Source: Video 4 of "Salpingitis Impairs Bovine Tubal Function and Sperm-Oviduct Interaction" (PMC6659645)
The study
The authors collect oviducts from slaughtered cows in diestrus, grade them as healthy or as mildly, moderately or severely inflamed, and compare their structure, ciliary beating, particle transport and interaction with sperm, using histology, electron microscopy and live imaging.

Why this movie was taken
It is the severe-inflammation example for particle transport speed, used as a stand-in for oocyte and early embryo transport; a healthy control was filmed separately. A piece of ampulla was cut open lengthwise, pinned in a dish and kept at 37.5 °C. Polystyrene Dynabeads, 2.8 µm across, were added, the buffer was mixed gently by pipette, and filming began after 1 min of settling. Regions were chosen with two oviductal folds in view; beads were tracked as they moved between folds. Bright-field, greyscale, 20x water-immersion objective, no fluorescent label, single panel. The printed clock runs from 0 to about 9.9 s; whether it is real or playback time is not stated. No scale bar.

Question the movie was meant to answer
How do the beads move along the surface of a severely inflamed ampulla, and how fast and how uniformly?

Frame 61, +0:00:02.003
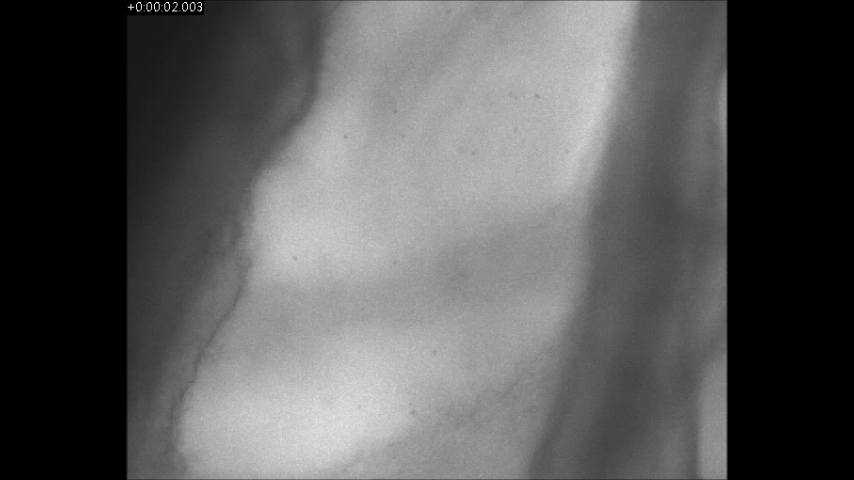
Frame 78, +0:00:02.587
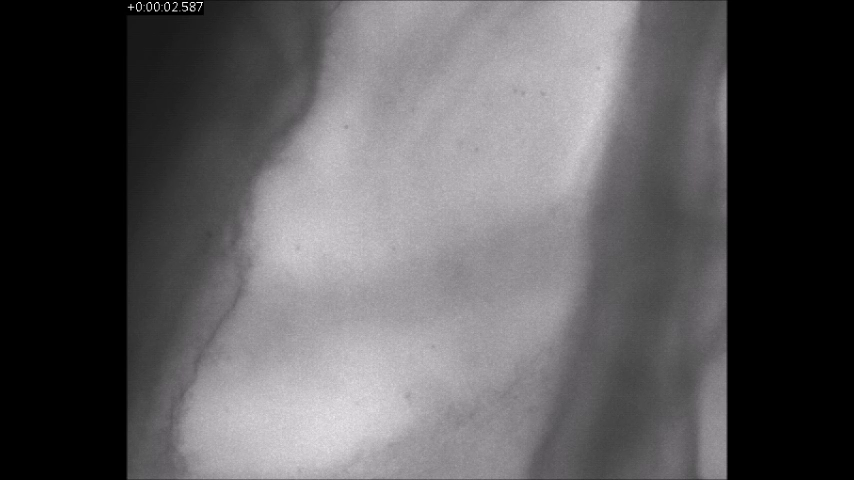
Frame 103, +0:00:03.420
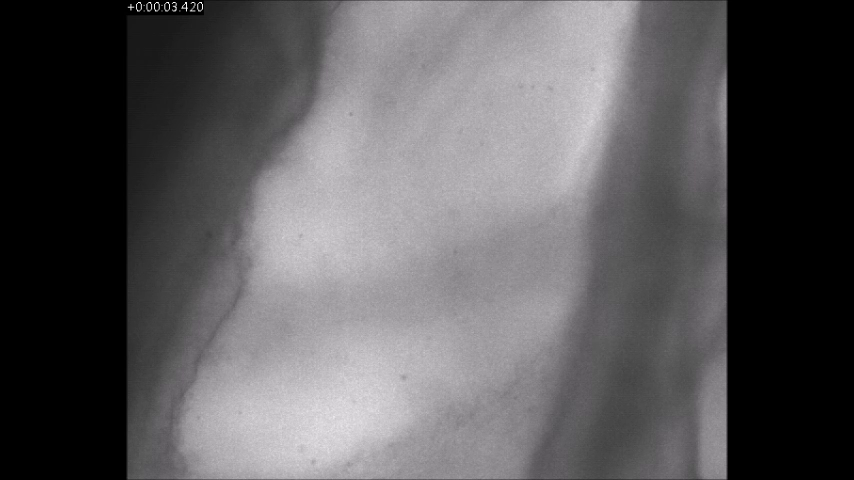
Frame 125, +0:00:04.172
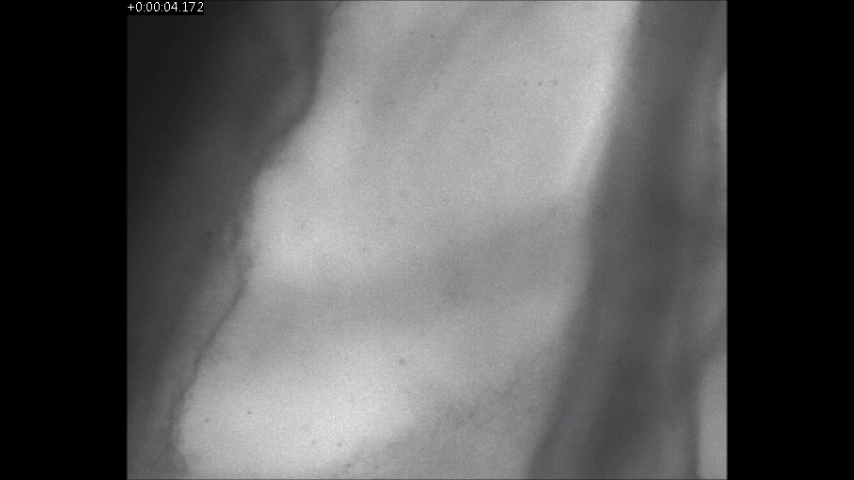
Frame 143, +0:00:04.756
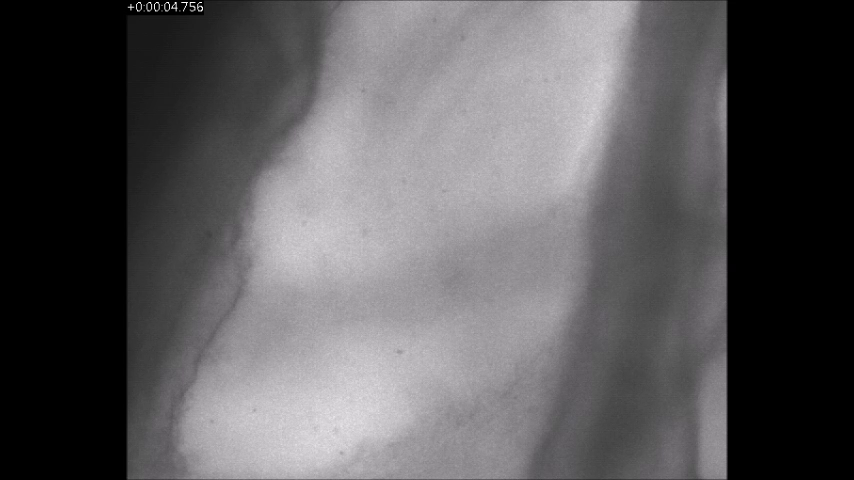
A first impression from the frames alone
A fast lane stays fixed in place: different beads speed up and brake at the same spots seconds apart. Seen in frames: beads on nearly the same upper-fold path about 5 s apart accelerate and then slow at the same places, while neighbours a short distance away move far more slowly. The notes put the rise at roughly 17 to 39 µm/s, falling to about 21, scaled on apparent bead width. Inference: a standing local pattern, such as a patch of surviving or strongly beating ciliated cells or channelling along a shallow crease, shapes the flow; random stalling of beads does not. In severely inflamed tissue, transport may then depend on a few preserved lanes, which a mean speed would hide. A shared rise in bead height could give the same profile.

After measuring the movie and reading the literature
Beads speed up and brake at fixed places
In one film of a severely inflamed cow oviduct, 5 of 5 beads entering one short stretch roughly doubled their speed there, up to 7 seconds apart, and the 4 that were filmed further slowed again, so a steady current set by place drives them; the healthy control film has steady currents too, so this is not shown to be a sign of disease.

What is not tested comes first. The film does not show bead height, and cilia under the lane cannot be seen, so the cause of the lane is open. There is one film per condition, so any link with inflammation is untested.

What is seen is clear for one lane. After repeated frames were removed (about 12 distinct images per second), five beads could be followed into the same short stretch. All five sped up there, 1.7 to 2.7 times, and peaked within 21 px of the same height in the image although at times from 2.9 to 10.1 s. Four then slowed; the fifth was still at its peak when the film ended. All ten pairs of speed profiles agree when aligned by place (r 0.84-0.95, lags up to 7.6 s); aligned by time most agree poorly, with three pairs at 0.70-0.80. So in this lane place, not the moment, sets the speed, and these beads do not stall at random.

This does not hold evenly over the field. In the inflamed film other beads passing the same spot at least 3 s apart predict speed only weakly (R2 0.18), and 4 of 11 path-sharing pairs agree; three of these four are the lane itself. One bead beside the lane goes 105 px/s within 11 px of another bead's path at about 15. Beads at different heights may explain this, but height was not measured.

Nor is it special to disease. In the healthy film place predicts speed better (R2 0.81; 0.70 after thinning to the same number of tracks) and 39 of 41 informative pairs agree.

Why the lane is fast is inferred. Paths narrow as beads speed up and widen as they brake, as in a flow squeezed between edges, and the lane lies on a dark band that may be a crease. But the balance fails on the exit and a linear fit does not confirm narrowing, so fluid also crosses the focal plane. A patch of better cilia, or a height change of a few micrometres, remains possible.

The paper already plots more variable bead speed in inflammation (Fig 6f) and bare patches (Fig 5d), without asking where speeds differ. Flow patterned by local cilia is known from bronchial cultures and brain ventricles. What is left as new is one measured fixed stretch on oviduct tissue. Next: split speed variance into place and time over all the authors' recordings by grade, with bead height recorded and cilia imaged at the lane.

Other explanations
1. Surviving or stronger cilia at this spot: about 25% as main cause; untested. For: Fig 5d shows bare patches among ciliated cells in severe inflammation. Against, weakly: flicker on the lane is 1.02-1.13 x the noise model against a median of 0.97, while tissue margins flicker clearly in both films. The lane's tissue is out of focus and 12 frames/s is below the beat rate, so this is no real exclusion.
2. Shared change of bead height: about 20% as sole cause. Against: width across the path stays 3.5-3.8 px for y 20-180 while speed goes 23-51-23 px/s, and beads do change focus at y 180-240 where speed is flat at 22-27 px/s. For: total bead darkness dips 186 to 128 in the fast stretch, and bead 24's very different speed nearby suggests strong change with height or sideways position. A shift of a few um is not excluded.
3. Flow changing with time, settling or stage motion: under 3%; no drift, and beads at different places show opposite trends at one moment.
4. Repeated frames or linking errors: under 2%; repeats removed and profiles are smooth.

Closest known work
Nearest: PMC5799192 (opened): human bronchial cultures, control and diseased; bead paths follow the local layout of cilia, straight or circular, and beads stay still where ciliated cells lack. Same kind of fact, with cilia mapped; airway, not oviduct.
PMC6659645 (opened, source): higher variation of bead speed; no map.
PMC4832340 (opened passages): same cow assay with LPS; mean speed and common direction only, in what was read.
PMC11870595 (opened): mouse brain ventricle, main stream plus local microflows tied to cell clusters.
PMC11092836 (opened passages): airway flow correlation length comparable to gaps between ciliated patches.
PMC12779159 (opened passages): simulated sparse clusters give fragmented velocity fields.
PMC5678121 (opened): focal injury of frog skin stops flow locally.
Left as new: a measured fixed fast-then-slow stretch on oviduct tissue, in one film.

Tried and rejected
Went against a wider claim: whole-field position map in the inflamed film R2 0.18 (r 0.59) against 0.81 in healthy; healthy thinned to 79 tracks still 0.70 (0.43-0.86), so the gap is not only bead number. Only 4 of 11 inflamed path-sharing pairs agree at r >0.7; 2 of 11 differ in speed by over 30% (37-63, 37-67), and the rest have little speed change or moderate agreement. Rise-then-brake by a strict index is rare in both films, 3/48 and 3/93.
Other: speed against bead contrast, r -0.07. Brownian check of clock and scale, too noisy to use. Ciliary flicker, inconclusive.
Speed ratio >2 within a track, 58% inflamed and 28% healthy: one film each, not a disease test.

